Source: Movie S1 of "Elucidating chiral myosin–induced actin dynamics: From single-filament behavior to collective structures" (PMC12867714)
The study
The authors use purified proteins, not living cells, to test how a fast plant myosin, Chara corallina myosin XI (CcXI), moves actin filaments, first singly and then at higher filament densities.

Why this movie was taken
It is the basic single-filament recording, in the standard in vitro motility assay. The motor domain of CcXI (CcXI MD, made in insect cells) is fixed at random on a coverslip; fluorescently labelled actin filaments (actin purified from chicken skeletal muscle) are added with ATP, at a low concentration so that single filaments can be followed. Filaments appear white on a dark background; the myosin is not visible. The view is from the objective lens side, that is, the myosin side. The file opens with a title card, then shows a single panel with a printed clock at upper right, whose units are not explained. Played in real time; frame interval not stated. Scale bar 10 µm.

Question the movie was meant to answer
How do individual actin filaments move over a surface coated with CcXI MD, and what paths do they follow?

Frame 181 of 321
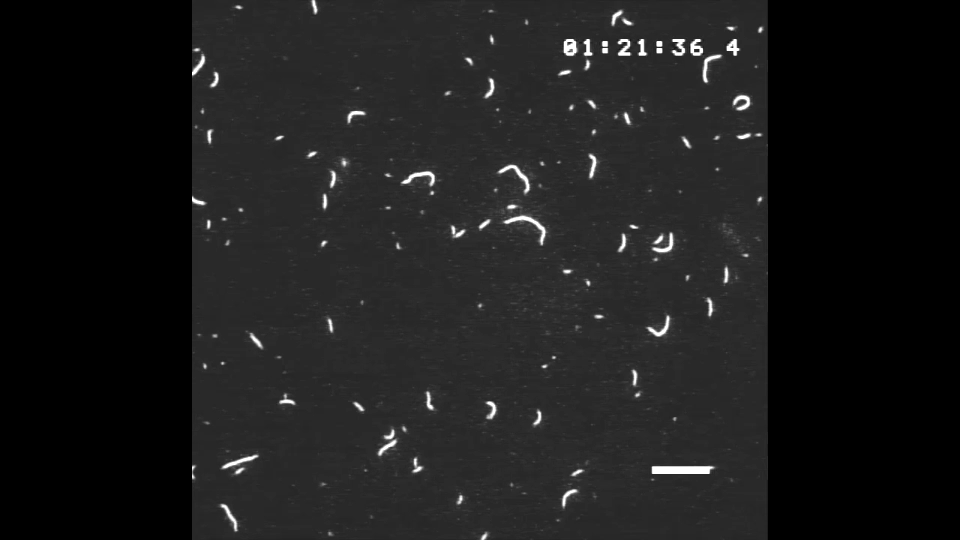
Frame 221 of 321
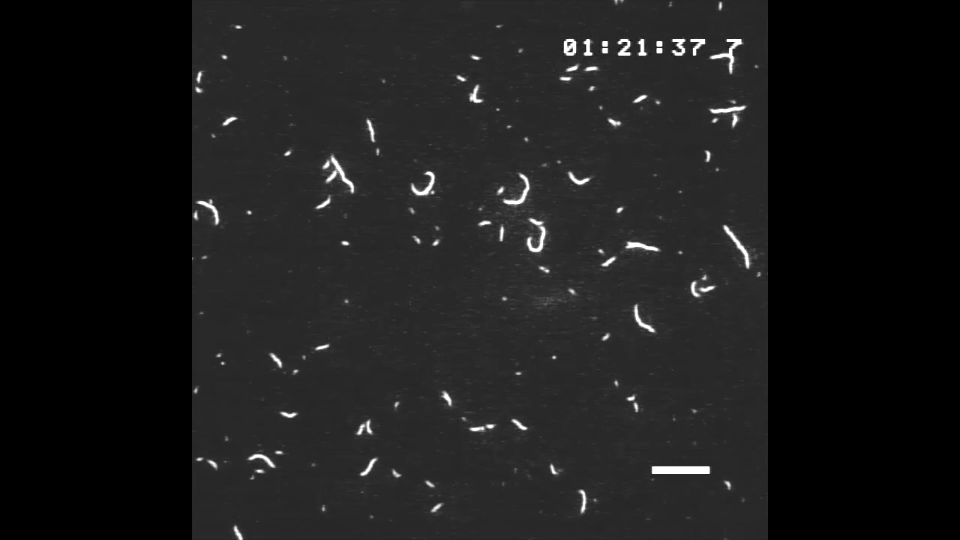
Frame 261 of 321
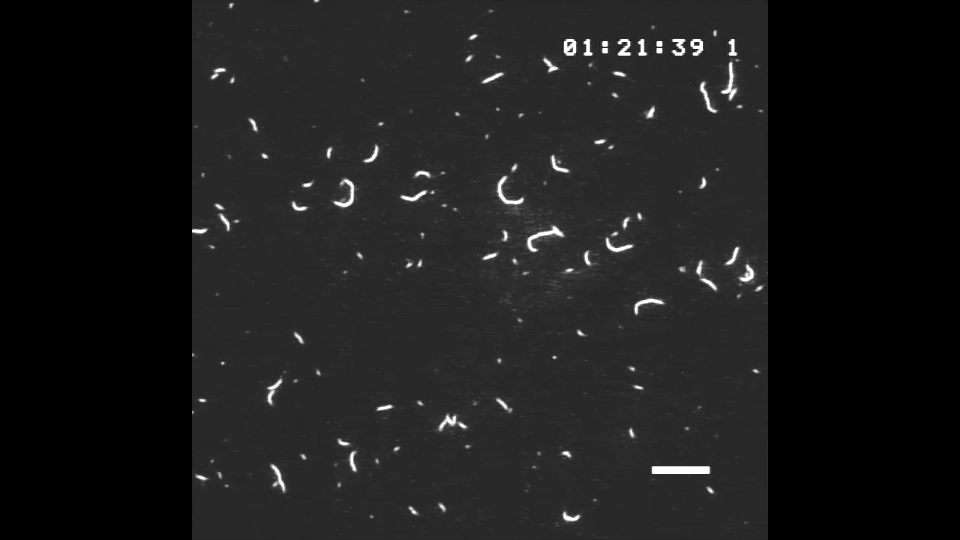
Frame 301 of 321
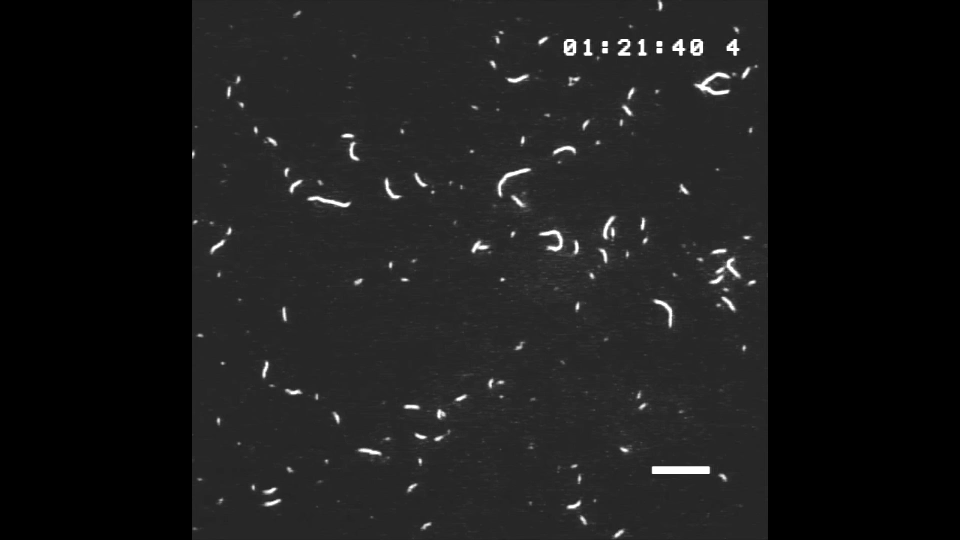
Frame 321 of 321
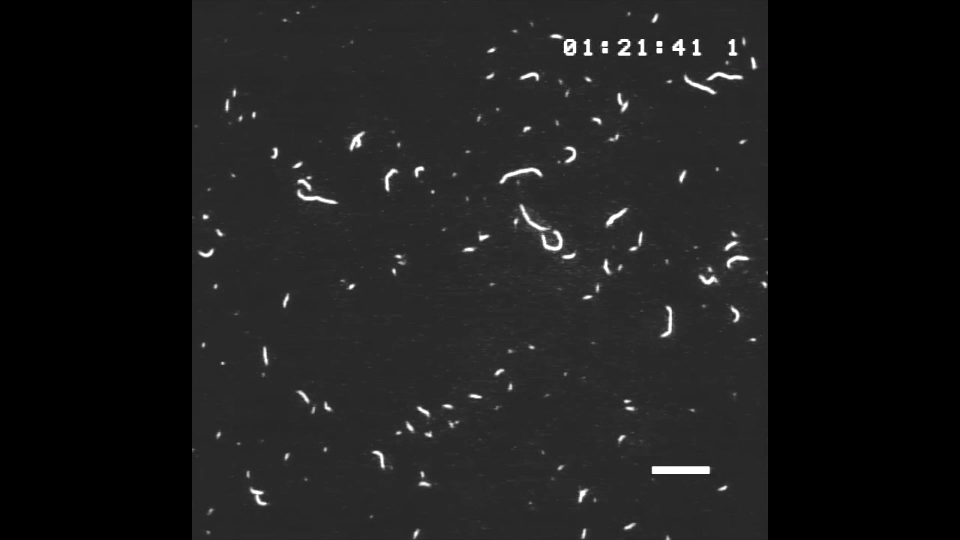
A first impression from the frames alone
A motor domain with little lever arm steers single actin filaments along clockwise paths. Seen: filaments with opposite and perpendicular headings curve to the same side of their own travel, clockwise from the myosin side, at about 3.5 µm/s and with radii mostly of a few µm. Heading-independent turning argues against drift, and advancing tips argue against pinning. Known: randomly oriented heads give no preferred direction, and thermal wandering gives no handedness. Inference: the asymmetry comes from the head-actin contact, probably a sideways stroke component acting on the leading tip, and does not need the full-length lever or tail. Single filaments that circle could also shape collective order at higher density.

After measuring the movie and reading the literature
Plant motor drives actin in clockwise circles
In this one field, 118 of 123 tracked stretches of actin filament pushed by a plant myosin's motor piece curved clockwise, whatever their heading or length, and this is the main result the paper itself reports and plots.

Actin filaments gliding on the motor piece of Chara myosin XI do not wander; they turn clockwise. In the live part of the movie, 118 of 123 track segments at least 4 µm long turned clockwise, with mean curvature 18.1 deg/µm (95% CI 16.2-20.0), a radius near 3.2 µm, at a median 3.4 µm/s. A second tracker gave 74 of 74 for the longest paths, though the first kept one long, nearly straight exception. The first reader's speed, handedness and radius are right.

The decisive tests of cause could not be run: no control-myosin movie, mutant, full-length motor or filament-rotation label is supplied. Handedness also rests on the authors' statement that the view is from the objective side.

The simple artefacts fail. Filaments heading in every direction turn to the same side. Immobile spots do not move, and curvature does not vary with field position. Tips advance, and in 23 cleanly tracked filaments tails retrace the heads' paths to within about half a pixel, so pinning and sideways slip do not explain the arcs; an earlier, cruder test had suggested 0.6 µm and was replaced. Curvature shows no dependence on filament length or speed, as expected if only the tip is steered.

The bias is present but weaker in two denser movies: 100 of 125 in S11 and 50 of 62 in S13, at about half the curvature. Two others play too fast to track.

The interpretation is partly supported. The construct is residues 1-746 with a lever of about 3.5 nm, so full lever and tail are unnecessary. The step to the head-actin contact is inference: the authors favour an oblique swing of the remaining lever, possibly shaped by the actin-binding interface. The related CbXI-3 piece, with the same lever length, curves filaments only 3.1 deg/µm in the paper, pointing to sequence within the motor domain. Twirling about the filament axis, known for other myosins, cannot be excluded as the route to bending.

None of this is new relative to the source. Its title card, text and Fig. 1B-E report clockwise paths, a mean of 18 deg/µm, a straight-running muscle myosin control, density dependence and tip steering. Fig. S2 draws the mechanism, and the rest of the paper shows how circling filaments form rings. One-sided turning was already known for class I myosins. Only length independence was not found plotted, and it confirms the authors' model. The finding is real, and it is the paper's headline.

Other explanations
1) Drift, flow or field distortion: against, all eight heading bins turn the same way, fixed objects stay put, no trend with position; for, a small pooled velocity of 0.18 µm/s, far too small and unable to turn opposite headings the same way; below 1%. 2) Pinned leading ends causing spirals: against, tips advance and tails retrace the path; below 2% as the general cause. 3) Thermal wandering: against, 118/123 one sign; it may explain the five exceptions. 4) Mirrored image: would change the handedness, not the one-sidedness; printed text is readable but could be added later, and I saw no orientation check in the passages read; about 5%, untested. 5) Torque about the filament's axis, or selective binding to one side of the helix, converted into bending at the tip: twirling by myosins is known but cannot be seen here; about 30%, untested. 6) Antibody attachment orienting heads: no heading dependence, and CbXI-3 with the same tag curves little in the paper; about 3%.

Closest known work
Nearest is the source itself, PMC12867714 (opened): same movie, same result, nearly the same mean curvature, plus controls and mechanism; nothing substantial is left as new. PMC10374968 (opened): Drosophila myosin ID turns gliding actin one way and the motor domain sets organ chirality; a different myosin class, described as counterclockwise/leftward there while the source calls it clockwise from the objective side (viewing side presumably accounts for this; not verified). PMC12012472 (opened): commentary on myosin Ic leftward turning and its lever swing. PMC10646037 (opened): fly myosin IC twists filaments about their axis; twirling, not in-plane circling. PMC8872768 (opened): CcXI and CbXI motor domains and the 3.5 nm lever; the passages returned dealt with speed, none with curved paths. PMC3461085 (tried, not in the open collection): original myosin Ic asymmetric motility, known here only through citations.

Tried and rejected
A first skeleton-overlap test of body slip gave about 0.6 µm, apparently against tip-following; it mixed in the newly reached tip and vacated tail, so I replaced it with head/tail tracking, where the signed offset was small (+0.03 µm, inward in 14 of 23). The counterclockwise tracks are few and mostly short; the first tracker keeps one at 10.5 µm, nearly straight, the second keeps none at 8 µm or more, so I claim no counter-turning subpopulation. Weaker curvature in S11 and S13 was not pursued: crowded fields, noisy tracks, and measured speeds also lower (about 1.6 and 2.7 µm/s). My first S13 run crashed on empty frames and was rerun.

